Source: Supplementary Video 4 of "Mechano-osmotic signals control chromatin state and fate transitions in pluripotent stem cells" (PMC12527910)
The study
The authors use human induced pluripotent stem (hiPS) cells to test how growth factors, cell shape and mechanical or osmotic stress act on the nucleus when cells leave pluripotency. They use fast imaging to measure small movements of the nuclear envelope.

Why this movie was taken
To test what drives or limits envelope movement. Living hiPS cells express LaminB1-RFP, which marks the nuclear lamina (shown in grey). All are in basal medium, which lacks the pluripotency-maintaining factors FGF2 and TGF-β1. Five labelled panels, left to right: Basal (no drug); CalyA (Calyculin A, used to raise contractility); CytoD (Cytochalasin D, depolymerizes actin); CytoD+Nocod. (Cytochalasin D plus nocodazole, to disrupt actin and microtubules); ATP-depl. (ATP depletion, given as actinomycin D plus 2-desoxyglucose). Acquired at 150 ms per frame for 600 frames; the file has 67 frames, about 1.35 s apart, with a printed clock from 0 to 89,100 ms. Scale bar 10 µm.

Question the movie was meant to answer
Do the shape and movement of the nuclear envelope differ between untreated cells and cells with altered contractility, cytoskeleton or ATP supply, and how?

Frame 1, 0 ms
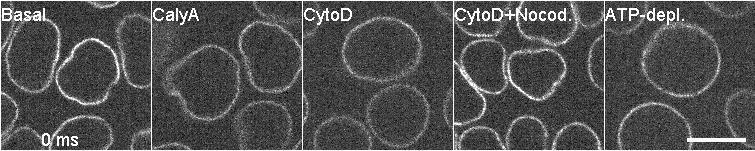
The nuclear lamina of these hiPS cells, reported by LaminB1-RFP, is a thin filament meshwork under the inner nuclear membrane, so each ring is an optical section through one nucleus. The lamina and chromatin resist deformation from inside. From outside, actomyosin and microtubules can push on the envelope or pull on it through LINC complexes, while osmotic pressure sets how taut it is. Undifferentiated stem cells are reported to lack A-type lamins [PMC3344930], which probably leaves their envelope easy to bend. The drugs test which of these forces, and which ATP-dependent processes, shape and shake it. Two are not specific: actinomycin D also blocks transcription, and calyculin A, a phosphatase inhibitor, also condenses chromatin [PMC10338514].

The drugs have presumably already acted, so this frame shows treated states without a before. Basal nuclei are elongated or indented; the central one carries an upper notch and an indentation on the opposite lower flank. A CalyA nucleus is drawn into a puckered corner, as uneven contractile load or condensing chromatin pulling inward could produce. CytoD and ATP-depleted nuclei are smooth and round or oval, consistent with lost cytoskeletal load. CytoD+nocodazole nuclei, however, flatten against close neighbours, and one is notched, so crowding or retained folds may also shape the envelope. With few nuclei per condition, these differences are tentative, and one frame cannot reveal movement.

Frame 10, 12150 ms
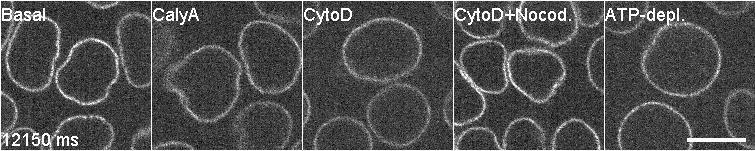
The envelope of basal nuclei is bending locally over seconds while the nuclei stay almost in place. In the central basal nucleus, the upper notch opens into a slightly gentler bend around 9–10 s without disappearing, and the indentation on the opposite lower flank, present from the start, stays about 0.3–0.4 µm deep. These are small adjustments of existing bends. This lamina is therefore soft enough to hold local curvature and readjust it quickly, either under pushing from outside or because spare envelope area lets it buckle.

The CytoD+nocodazole nucleus keeps the shallow crease on its lower flank and kinks it a little more sharply by 12 s. Such a bent outline probably does not require intact actin and microtubules; chromatin motion, residual filaments or thermal fluctuation could drive it in a slack envelope. The CalyA corner persists, and the flank just below it hollows from about 0.4 to 0.7 µm by 8 s, so this corner is a moving deformation and not simply a set fold.

CytoD and ATP-depleted nuclei keep their smooth outlines. In the latter, lost ATP-driven agitation is one explanation, but a rounder, tauter envelope would also suppress bending.

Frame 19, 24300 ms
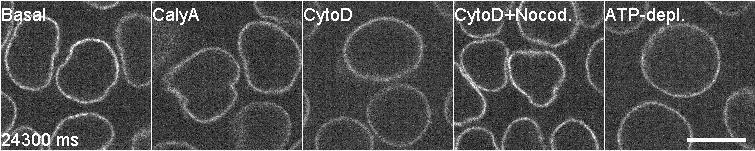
The envelopes of basal, CalyA and CytoD+nocodazole nuclei keep bending, each at local sites. In the central basal nucleus, the lower-flank indentation eases from about 0.4 to 0.2 µm by 19–24 s, while the opposite upper notch stays at 0.4–0.5 µm. One bend can thus relax while another on the same envelope holds, so at least the lower one is not a fixed fold.

The CalyA nucleus keeps its puckered corner but acquires a sharp inward cleft on the opposite side, facing its neighbours: first slight at about 16 s, deep by 20 s and nearly 0.9 µm at 24 s. Calyculin A is known to raise myosin activity, so a contracting bundle may be pressing on the envelope. In HeLa cells, however, calyculin A invaginations persisted when myosin was inhibited and were attributed to condensing chromatin pulling inward [PMC10338514]. Neither chromatin nor myosin is labelled here.

The CytoD+nocodazole nucleus deepens its earlier crease to about 0.4 µm and gains a shallower one opposite by 24 s, leaving a narrowed lobe. Bending therefore probably continues without intact filaments, although residual filaments remain possible.

CytoD and ATP-depleted nuclei remain smooth. Because CytoD+nocodazole nuclei bend while CytoD nuclei do not, actin loss alone does not predict envelope shape here.

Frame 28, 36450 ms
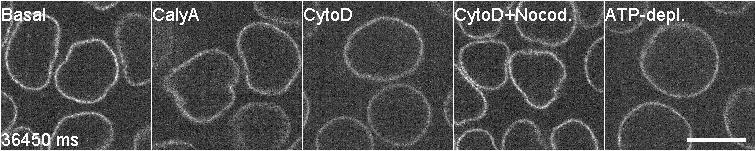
Most folds are being held in this interval, some of them at their deepest. In the central basal nucleus, the upper notch persists and sharpens to its tightest bend at about 32–35 s, while the lower flank stays nearly flat. A bend this local suggests a focused push or pull, or a weak spot in the lamina.

In the CytoD+nocodazole nucleus, both creases beside the narrowed lobe deepen slightly to about 27 s, and the one on the lower right flank then eases only modestly, so the lobe is a little broader by 36 s but not yet unfolded. Unfolding is therefore slow compared with the formation of the CalyA cleft.

That CalyA cleft narrows but remains about 0.75 µm deep, and the puckered corner persists. The adjacent CalyA nucleus develops a broad concavity of about 0.45 µm on the side facing the first one. Paired hollows across one gap could come from something between the nuclei pressing on both, such as contracting cortex at the cell border, but each could also arise inside its own nucleus.

CytoD nuclei remain smooth. The ATP-depleted nucleus shows only a faint flattened facet on one flank, near the limit of what can be resolved. This fits a tauter envelope or weaker driving forces.

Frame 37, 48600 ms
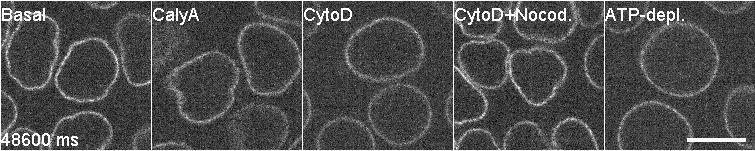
The folds that were held now relax in part, while new bends appear elsewhere on the same envelopes. The central basal nucleus loses its upper notch, from about 0.4 µm at 36 s to 0.13 µm at 48 s, and becomes rounder with only mild undulations. Its bends are therefore reversible over tens of seconds and intermittent.

The CytoD+nocodazole nucleus unfolds one side of its lower lobe: the crease on one flank is nearly gone by about 43–45 s, while the opposite flank stays concave at about 0.35 µm. From about 43 s a shallow dip forms on the upper side and is still present at 48.6 s. Unfolding and bending thus overlap within one envelope, as expected if slack is redistributed along a soft lamina. Chromatin motion or residual filaments could supply the push, and contact with neighbours may also shape it.

The CalyA cleft shallows from nearly 0.8 to about 0.5 µm but does not disappear, whereas the flank below the puckered corner hollows further, to about 0.8 µm, so the corner stands out more. The neighbouring CalyA nucleus loses the concavity that faced this one. Load on the facing sides has probably eased, though passive unfolding is equally possible.

CytoD and ATP-depleted nuclei stay rounded. Their similar behaviour cannot separate a taut envelope from weaker driving forces.

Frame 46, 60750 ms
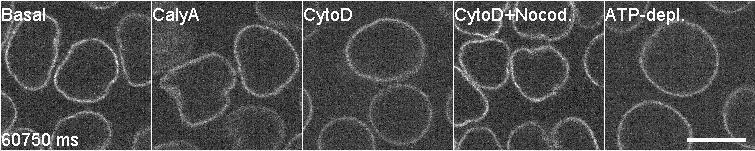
The CalyA nucleus folds more strongly on both sides and begins to move. The cleft facing its neighbours, which had only partly relaxed, deepens again from about 0.5 to 0.7 µm by 59–61 s, while the flank below the opposite corner hollows to about 1 µm, the deepest bend in these nuclei. The corner becomes more drawn out and the nucleus more angular. At the same time this nucleus and the adjacent CalyA nucleus start shifting in the same direction, the adjacent one by roughly 0.7 µm. A common shift suggests contraction or flow in the surrounding cells, which could pull the corner too; the cleft could instead come from chromatin pulling inward or from a locally weak lamina. The adjacent CalyA nucleus is smooth while it moves, so the drug does not crumple every envelope.

In the CytoD+nocodazole nucleus, the upper dip sharpens into a notch by the end while the lower lobe rounds out, further evidence that slack is redistributed despite treatment against actin and microtubules. The central basal nucleus begins to regain its lower-flank indentation at about 60 s, consistent with recurrent, intermittent bending.

CytoD and ATP-depleted envelopes remain largely smooth at this resolution; smaller, sub-pixel fluctuations cannot be excluded.

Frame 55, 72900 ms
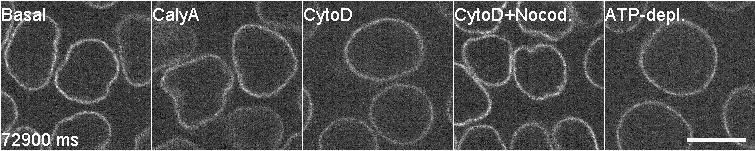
The CytoD+nocodazole nucleus is reshaped as its neighbours move, with its filaments targeted. Its left neighbour starts to shift, by about half a micrometre between 61 and 73 s, while another nucleus advances behind it; the flank facing this neighbour flattens and the two laminae run side by side by about 67–70 s. The lower end rounds out, so the heart-like outline becomes broader and blunter, while the upper notch deepens to about 0.6 µm. Close packing therefore probably helps set which parts of this soft envelope flatten, but contact cannot readily explain a notch on a side facing away from that contact; chromatin forces, residual filaments or envelope slack could.

The CalyA nucleus keeps shifting together with its neighbour and partly relaxes: its corner becomes blunter by 73 s, while the opposite cleft, still about 0.75 µm deep at 69 s, opens into a broader, shallower concavity. A fluctuating load or elastic recoil fits this better than a set fold.

The central basal nucleus retains its lower-flank indentation at nearly 0.4 µm, so some bends last ten seconds or more. CytoD envelopes remain smooth. The ATP-depleted nucleus shows a slight dent in a flattened, obliquely cut facet around 66–69 s that then fades, so its envelope is not perfectly rigid.

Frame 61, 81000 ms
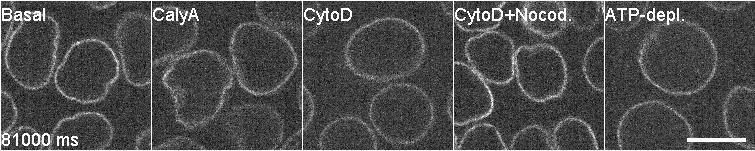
The CalyA nucleus deforms again where it had just relaxed. Its blunted corner is pinched into a narrower lobe as the envelope above it bends inward by about 78–81 s; the concavity below stays roughly 0.8–1 µm deep. From about 74 s lamina signal spreads inside that concavity, probably because the folded envelope tilts through the optical section, so part of the ragged outline is surface seen obliquely. A nucleus that has come into the section now lies against the upper bend, so contact is a strong candidate for pressing it in. A pull at the tip, contractile bundles or chromatin pulling inward remain possible, and none was imaged.

In the CytoD+nocodazole panel, the left neighbour moves fastest now, by about three quarters of a micrometre between 73 and 81 s, keeping its flank pressed along the central nucleus. That nucleus grows smoother: its upper notch falls from about 0.6 to 0.35 µm and its lower flank loses its concavity. Nuclei thus still move and unfold under drugs against actin and microtubules, probably pushed by one another in a crowded layer.

The central basal nucleus keeps its lower-flank indentation, now lasting about 20 s and deepened to nearly 0.5 µm, which makes it slower than the earlier bends. CytoD and ATP-depleted envelopes stay rounded, with no clear new folds.

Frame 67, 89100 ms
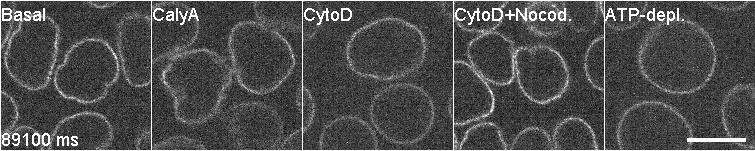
The basal envelope again bends at two sites at once, as it did at the start. In the central nucleus, the upper notch becomes distinct by about 86 s, at more than 0.4 µm, while the opposite lower-flank indentation, now nearly 30 s old, persists. The two folds therefore recur at the same places but do not simply trade off; local pushes on a slack envelope, or two weak spots in the lamina, would explain both.

The CalyA nucleus partly relaxes again: the bend above its tip flattens, leaving a blunter lobe, while the concavity below stays about 0.7–0.8 µm deep. Lamina signal inside this concavity persists, so some of the change may be out-of-plane movement. The gap to the adjacent CalyA nucleus closes to about 0.6 µm.

The CytoD+nocodazole nucleus loses its slight lower bend and rounds out, but stays flattened against its neighbour, which has stopped advancing, consistent with contact shaping a soft envelope.

CytoD and ATP-depleted nuclei end rounded. The upper CytoD nucleus shows a faint flattening or wrinkle on one flank at about 85–88 s, and the ATP-depleted nucleus a flattened facet, both near the resolution limit. Visible folding thus differs among these few nuclei, but does not simply track filament loss. Slack, packing and active forces remain unseparated, and finer fluctuations need contour measurements on the full-speed recording.

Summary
The LaminB1 meshwork encloses each nucleus as a thin, bendable shell. Its outline reflects outside load, chromatin inside, osmotic tension and spare envelope area. The central basal nucleus bends at two sites: an upper notch and an opposite flank indentation are both present at 0 s. The flank eases by about 20–24 s and indents again from about 60 s; the notch is sharpest at 32–35 s, gone by 48 s and distinct again at 86 s. One CalyA nucleus keeps a drawn-out corner and forms a cleft of nearly 0.9 µm by 24 s. The cleft eases to 0.5 µm by 48 s and deepens to 0.7 µm by 59–61 s, when the flank below the corner hollows to about 1 µm; the corner pinches at 81 s and partly relaxes. The CytoD+nocodazole nucleus creases by 24–27 s, unfolds gradually from one side by 45 s, gains an upper notch that is deepest at about 73 s, then rounds out as a moving neighbour presses along it. CytoD and ATP-depleted nuclei stay rounded, with only faint facets. A slack, soft lamina exposed to changing forces would behave this way, but neither slack nor force was measured.

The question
Partly answered. Envelope shape and visible movement differ between panels. Indentations reach about 1 µm under CalyA, 0.5–0.7 µm in basal and CytoD+nocodazole nuclei, and mostly stay below 0.3 µm in CytoD and ATP-depleted nuclei. Slow outline movement is clearly larger only in the CalyA and CytoD+nocodazole nuclei (about 0.2–0.26 µm in the central ones); the basal nucleus (about 0.08 µm) barely exceeds CytoD and ATP-depleted nuclei (about 0.06–0.07 µm, noise included). Compare 0, 24.3, 48.6, 72.9 and 89.1 s. Contractility could sharpen folding, but in HeLa cells calyculin A also condenses chromatin, and its deformations persisted with myosin inhibited [PMC10338514]. ATP loss could suppress folding, as reported for other nuclei; blocking transcription is reported to raise fluctuations [both tabulated in PMC10338514], so actinomycin D's transcriptional effect alone does not predict the smooth outline. Folding after CytoD+nocodazole argues against a simple need for intact actin and microtubules, although depolymerization is not shown. Few nuclei, differing initial shapes and no pre-drug frames prevent a causal ranking.

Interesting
First, basal and CalyA envelopes refold at the same sites (basal notch at 35 and 86 s, basal flank at 12 and 60–89 s; CalyA cleft at 24 and 59–61 s). Local lamina weakness or a recurring load could explain this. Recurrence is clear, its cause unknown; imaging lamina density together with chromatin and myosin would test it.

Second, CytoD+nocodazole nuclei fold although CytoD nuclei do not. The central one is also smaller in section (about 65 µm², against 80–125 µm² for the tracked CytoD and ATP-depleted nuclei), and its left neighbour moves by more than 1 µm between 61 and 81 s. Nocodazole is reported to lower envelope fluctuations elsewhere [tabulated in PMC10338514], so crowding and a slacker envelope may matter more than microtubule loss. Confidence is low. Nocodazole alone, matched cell density and hypo-osmotic swelling would separate these; swelling should remove folds if slack is needed.

Third, the two CalyA nuclei shift together by about 1.7 µm, mostly after 49 s, while the gap between them narrows from about 1.3 to 0.6 µm and another nucleus comes into the section. Colony-wide contraction might move and deform nuclei together, but drift in depth could contribute. Confidence is moderate for the movement, low for the cause. Volumetric imaging with myosin inhibition would test it.

